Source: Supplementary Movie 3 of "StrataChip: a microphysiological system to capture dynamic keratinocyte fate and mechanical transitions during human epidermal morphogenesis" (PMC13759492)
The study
The authors build a small PDMS device in which human keratinocytes (Ker-CT, an immortalized line) grow on a collagen gel containing human dermal fibroblasts. Medium is then removed from above to make an air-liquid interface, and the keratinocytes form a layered epidermis. They examine the tissue by staining, single-cell RNA sequencing and live imaging.

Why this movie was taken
It is part of the live imaging of early stratification. No perturbation is described. Keratinocytes are labelled with the live F-actin probe Spy555-FastAct (white), which shows cell outlines; nuclei are not labelled. It is a single panel, an orthogonal (side) view from a spinning disk confocal stack (z-step 1 µm). The figure legend gives the stage as 2 days in culture (post-ALI); how this is counted is not fully clear. Frames are 5 min apart, with printed times from 0 to 60 min. Scale bar 20 µm.

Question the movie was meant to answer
How do individual keratinocytes in the early epidermal tissue change shape, position and contacts over one hour, if at all?

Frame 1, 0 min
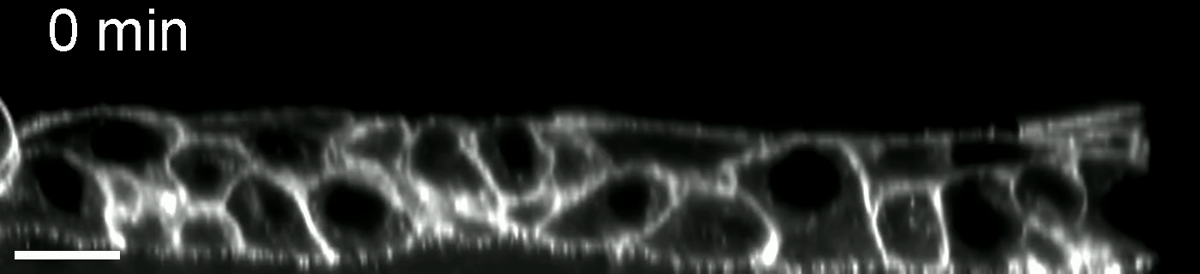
Human keratinocytes here are building an epidermis, and the sheet is caught early, when it has basal and suprabasal cells but not yet orderly strata. In skin generally, basal cells grip the matrix through integrins and proliferate. Some then detach, move up and flatten as they differentiate, while cadherin junctions and desmosomes keep them attached to their neighbours. Cortical actomyosin sets each cell's tension and shape, so FastAct reports both cell outlines and where F-actin is concentrated.

The tissue is about 25 to 30 µm thick, mostly two to three cells deep. Basal cells range from domed to columnar and meet the collagen along a row of F-actin puncta, probably adhesion sites or small basal protrusions. Long, thin cells already roof much of the sheet, suggesting that a flattened surface layer has begun to form. Between these levels, rounded and wedge-shaped cells interlock. In the close-up, two plump cells reach nearly to the surface, divided by an oblique contact that runs down into F-actin-rich material near the base. They could be rising, wedged between neighbours, or still attached to the matrix outside this plane; one section cannot tell.

The hour ahead tests whether such cells change shape, level or contacts, or whether this packing is stable.

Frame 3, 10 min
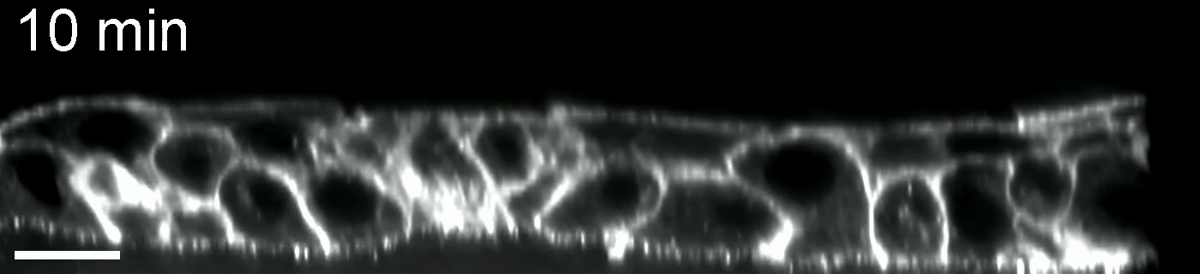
The keratinocytes are already moving over anchored bases, although they mostly keep their neighbours. At the domed end of the tissue, the surface cell, the rounded cell beneath it and the body of the adjacent basal cell shift outward together by roughly 2 to 4 µm. The foot of the basal cell's lateral contact barely moves, so that contact tilts. This fits local shear, with adhesion holding the base while cell bodies deform and slide above it. F-actin along the tilted contact and around the small cell beside it thickens by 10 min, beyond a general rise in probe signal. Actomyosin may be assembling there to pull or brace the contact, but actin-rich cells entering this thin section could look the same.

Farther along, a large domed basal cell next to the cuboidal cells begins to lose ground on the matrix. The open base between its two flanking contacts narrows from about 17 to 15 µm, with an F-actin-rich foot thickening inward on one side and the cuboidal neighbour's contact edging in on the other. Its nucleus stays at the same height, so only the base is changing.

In the central cluster, a low F-actin-rich patch expands, and one cell beside the oblique contact becomes rounder without clearly rising, because the nearby base and surface shift up too.

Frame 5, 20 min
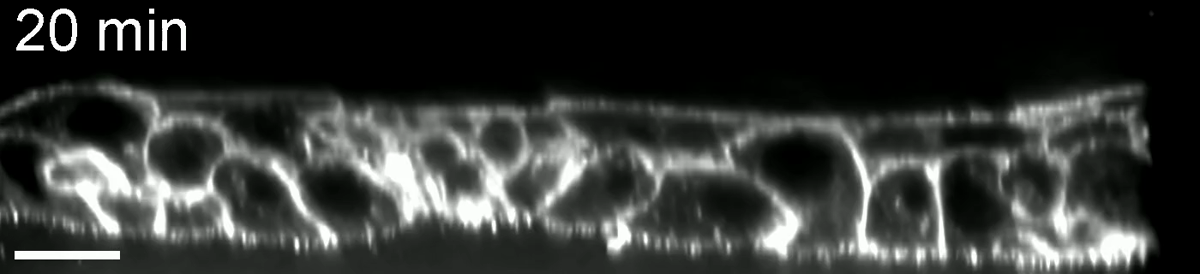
The small F-actin-rich cell at the domed end is now changing shape and contacts on its own, which simple shear of the tissue does not explain. It first elongates outward between the surface cell and the basal cell. Then, between 15 and 20 min, the inner end of its F-actin-rich border pulls away from the junction beneath the rounded suprabasal cell. Both ends shift about 5 to 6 µm, versus 1 to 2 µm for that rounded neighbour, while the stalk below stays anchored. Front extension followed by rear retraction suggests active crawling, probably actin-driven protrusion with actomyosin contraction behind, although a cell tilting through this section could look similar.

The large domed cell keeps losing basal contact, its open base narrowing further to about 11 µm. Most of the ground goes to the adjacent cuboidal cell, whose own base spreads from about 13 to 15 µm as the contact between them slides inward at its foot. Constriction of the domed cell's base, spreading by its neighbour, or both could do this.

In the central cluster, the long oblique contact loses its straight outline and the cells it divided appear as smaller, rounder profiles above dense F-actin patches. Junction remodelling or movement out of plane could explain this.

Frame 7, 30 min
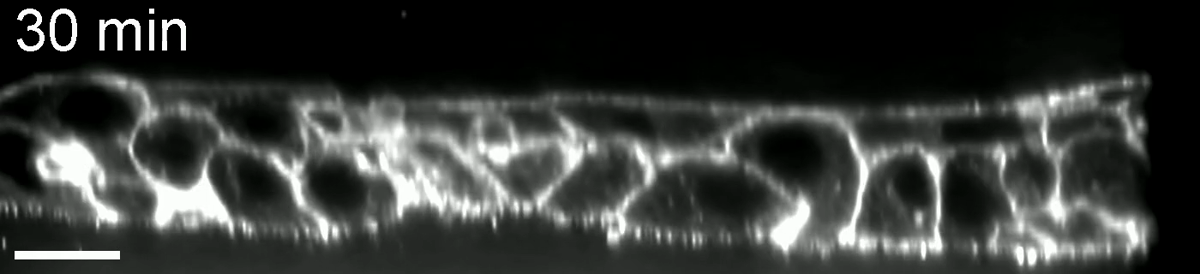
The large domed cell's base is now closing: its open basal width falls to about 7 µm, less than half that at the start, while its nucleus and roof keep nearly the same height above the collagen. A thick F-actin-rich foot leans in from one side, and on the other the contact with the cuboidal neighbour now slopes inward toward its foot, giving that neighbour a base of about 16 µm. Loss of matrix contact thus precedes any clear rise, as expected early in delamination, although the foot could extend out of this plane.

The small F-actin-rich cell at the domed end is pulling in rather than crawling on. Its outer end stalls while its inner border curls and retracts by about 4 µm, and by 30 min its hollow profile has collapsed into a compact F-actin mass on a still-anchored stalk. That weakens my suggestion of sustained crawling and favours actomyosin contraction, or the cell leaving this section.

The rounded suprabasal cell next to it bulges about 3 µm outward and extends toward the base. The small basal cell beneath becomes 1 to 2 µm shorter and its profile fills with F-actin, mostly after 25 min. It is probably contracting or being squeezed, though the section may be grazing its cortex.

In the central cluster, one rounded profile disappears and the other shrinks as broader, wedge-shaped cells appear below.

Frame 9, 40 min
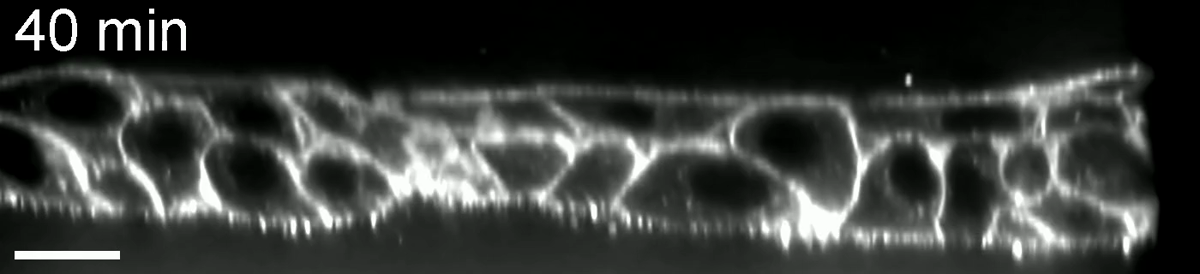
The keratinocytes are exchanging access to the matrix, in both directions. At the domed end, the rounded suprabasal cell lengthens from roughly 15 to 20 µm. Its top hardly moves while its lower end reaches the collagen, and the F-actin-filled cell beneath shrinks to a small remnant at one side. It may be reinserting into the basal layer, but my "suprabasal" label may be wrong if its foot lay outside this plane.

The large domed cell farther along does the opposite. Its two narrowing basal contacts meet by 35 min, when F-actin fills the remaining gap, and by 40 min its underside is lifted about 5 µm. Closure after half an hour of steady narrowing points to a process specific to this base, probably actomyosin constriction of the foot, neighbours advancing beneath it, or both. The cuboidal neighbour has kept the ground it gained.

The compact F-actin mass disappears, leaving a long, smooth contact as the outermost basal cell fills the space, so it may have left the section. Central profiles keep reshuffling over persistent basal F-actin, while the contact between the two cuboidal cells holds its place.

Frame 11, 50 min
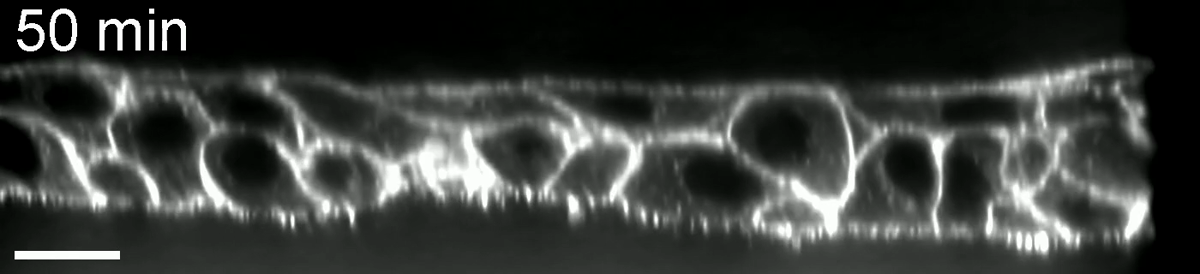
The large cell now rounds above a narrow foot while neighbours occupy the matrix it has given up. The F-actin mass beneath it thins by 45 min and opens into a shallow, low-F-actin wedge between its underside and the collagen, probably another cell's foot spreading in. On the opposite side the cuboidal cell's base has reached about 20 µm, and the upper part of the contact between the two opens into a small triangular gap or cell wedge beneath the surface layer. Underlapping therefore seems to act together with narrowing of the large cell's own base; which one pulls or pushes is not shown. Complete detachment is not shown either.

The cell that reached the collagen keeps that contact and broadens its foot as the F-actin-rich remnant beside it fades. Stable reinsertion is plausible, although a foot out of plane could still explain it.

In the central cluster, small upper profiles give way to a long, sloping cell beneath the roof. Basal F-actin spreads at 45 min, then condenses into two pillars as the adjacent basal cell domes up by about 2 µm over the collagen. Actomyosin may be pulling or bracing its contact there, though cells crossing the section could contribute.

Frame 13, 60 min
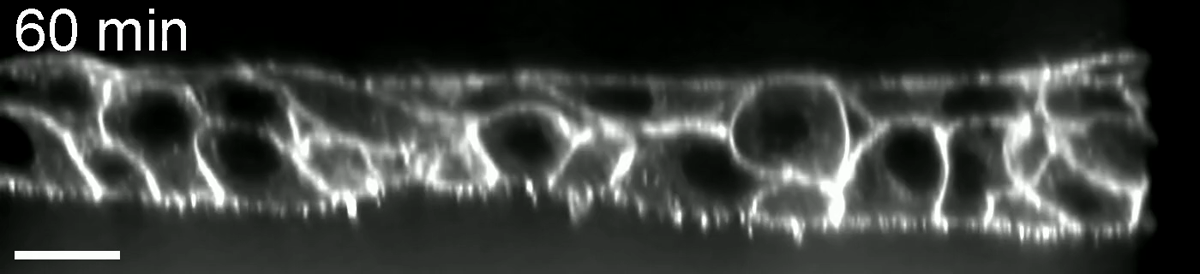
The large rounded cell is now held off the collagen in this plane by a thin stalk, the shape expected of a delaminating basal cell. By 55 min its lowest point has lifted, leaving an F-actin-rich stalk that lengthens from about 4 to 7 µm, while the low-F-actin profile beneath gains a clear outline and meets the cuboidal cell. Its nuclear region sits only about 2 µm higher above the collagen than at the start, so it has mainly rounded and drawn in its base rather than travelled upward. In mouse embryonic epidermis, delaminating cells likewise keep a narrow basal process and leave over 30 to 60 min [PMC13120672]. The stalk, or a foot elsewhere, may still anchor this one.

In the central cluster, the two F-actin pillars break up and a small wedge-shaped basal profile opens between their remnants. The adjacent basal cell domes up by about another 1 µm over the collagen, consistent with lateral contraction or crowding. The basal cell on the cluster's other side shortens and fills with F-actin, probably contracting or being grazed at its cortex.

The elongated cell near the domed end keeps its broad foot, supporting stable matrix contact. The contact between the cuboidal cells persists, although beyond them a small round cell narrows beside thickening F-actin after 55 min. Neighbours thus trade matrix contact without visible disruption of the surface layer.

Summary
Early stratification in these human keratinocytes combines anchored adhesion with mobile cell bodies. A flattened surface layer stays continuous and F-actin puncta persist along the collagen, while cells between them trade shape, level and contacts.

The clearest event is the gradual loss of matrix contact by a large domed basal cell. Its open base narrows from about 17 µm at 0 min to 15, 11 and 7 µm at 10, 20 and 30 min, and closes by 35 min beneath an F-actin-rich patch. The adjacent cuboidal cell spreads its own base from about 12 to nearly 20 µm, while a separate profile opens under the other side after 45 min. The cell rounds and by 60 min sits on a thin stalk.

At the domed end, a small F-actin-rich cell extends, retracts and condenses by 30 min, then leaves the plane by 40 min. Its rounded neighbour, seemingly suprabasal, elongates to the collagen by 40 min and keeps a broad foot to 60 min. The central cluster reshuffles throughout.

Actomyosin contraction and neighbour spreading or crowding probably drive these changes. FastAct shows F-actin, not force or myosin activity.

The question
The movie answers this largely for one cell. Keratinocytes clearly change shape and contacts within an hour, but unevenly. The 0, 10, 20 and 30 min frames show the domed cell's base narrowing; the 40 to 60 min frames show rounding, lifting of its underside and underlapping. The authors' legend calls the movie a delamination event. In their bottom-view reconstruction (Supplementary Movie 5), the outlined cell, probably this one, loses roughly 60% of its visible basal footprint but still has some at 60 min. Delamination is therefore well advanced, not complete.

Changes in height are smaller than they look. The tissue and gel rise together in the field, and relative to the local collagen the domed cell's nuclear region gains only about 2 µm. Without fate markers, the movie cannot establish differentiation, or reinsertion of the elongated cell.

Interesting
First, basal narrowing precedes rounding and lifting by about half an hour, while a neighbour takes over the vacated matrix. I am confident of the order in this section. The pace and narrow basal process match delamination in mouse epidermis [PMC13120672]. Mitotic rounding is an alternative, since it too reduces basal volume in other epithelia [PMC12324399], but a nuclear region remains visible and no furrow forms by 60 min. The dividing cell in Supplementary Movie 6 furrows at 45 min. Labelled histone, keratin 10 and longer full volumes would settle it.

Second, a seemingly suprabasal cell gains collagen contact, suggesting that layer position may be reversible this early. Confidence is low to moderate, because a hidden foot could explain it. Mosaic membrane labelling, integrin β4 and three-dimensional tracking would test it.

Third, F-actin is concentrated at the domed cell's foot while its base narrows, and fills the gap as it closes. It could mark contraction, or Arp2/3-driven actin assembly like that linked to keratinocyte delamination [PMC5849617]. Causation is unproven, grazed cortex could contribute, and probe signal rises across the whole tissue, so only local increases count. Live myosin II and paxillin imaging, local laser cutting, and acute ROCK or Arp2/3 inhibition would test this.

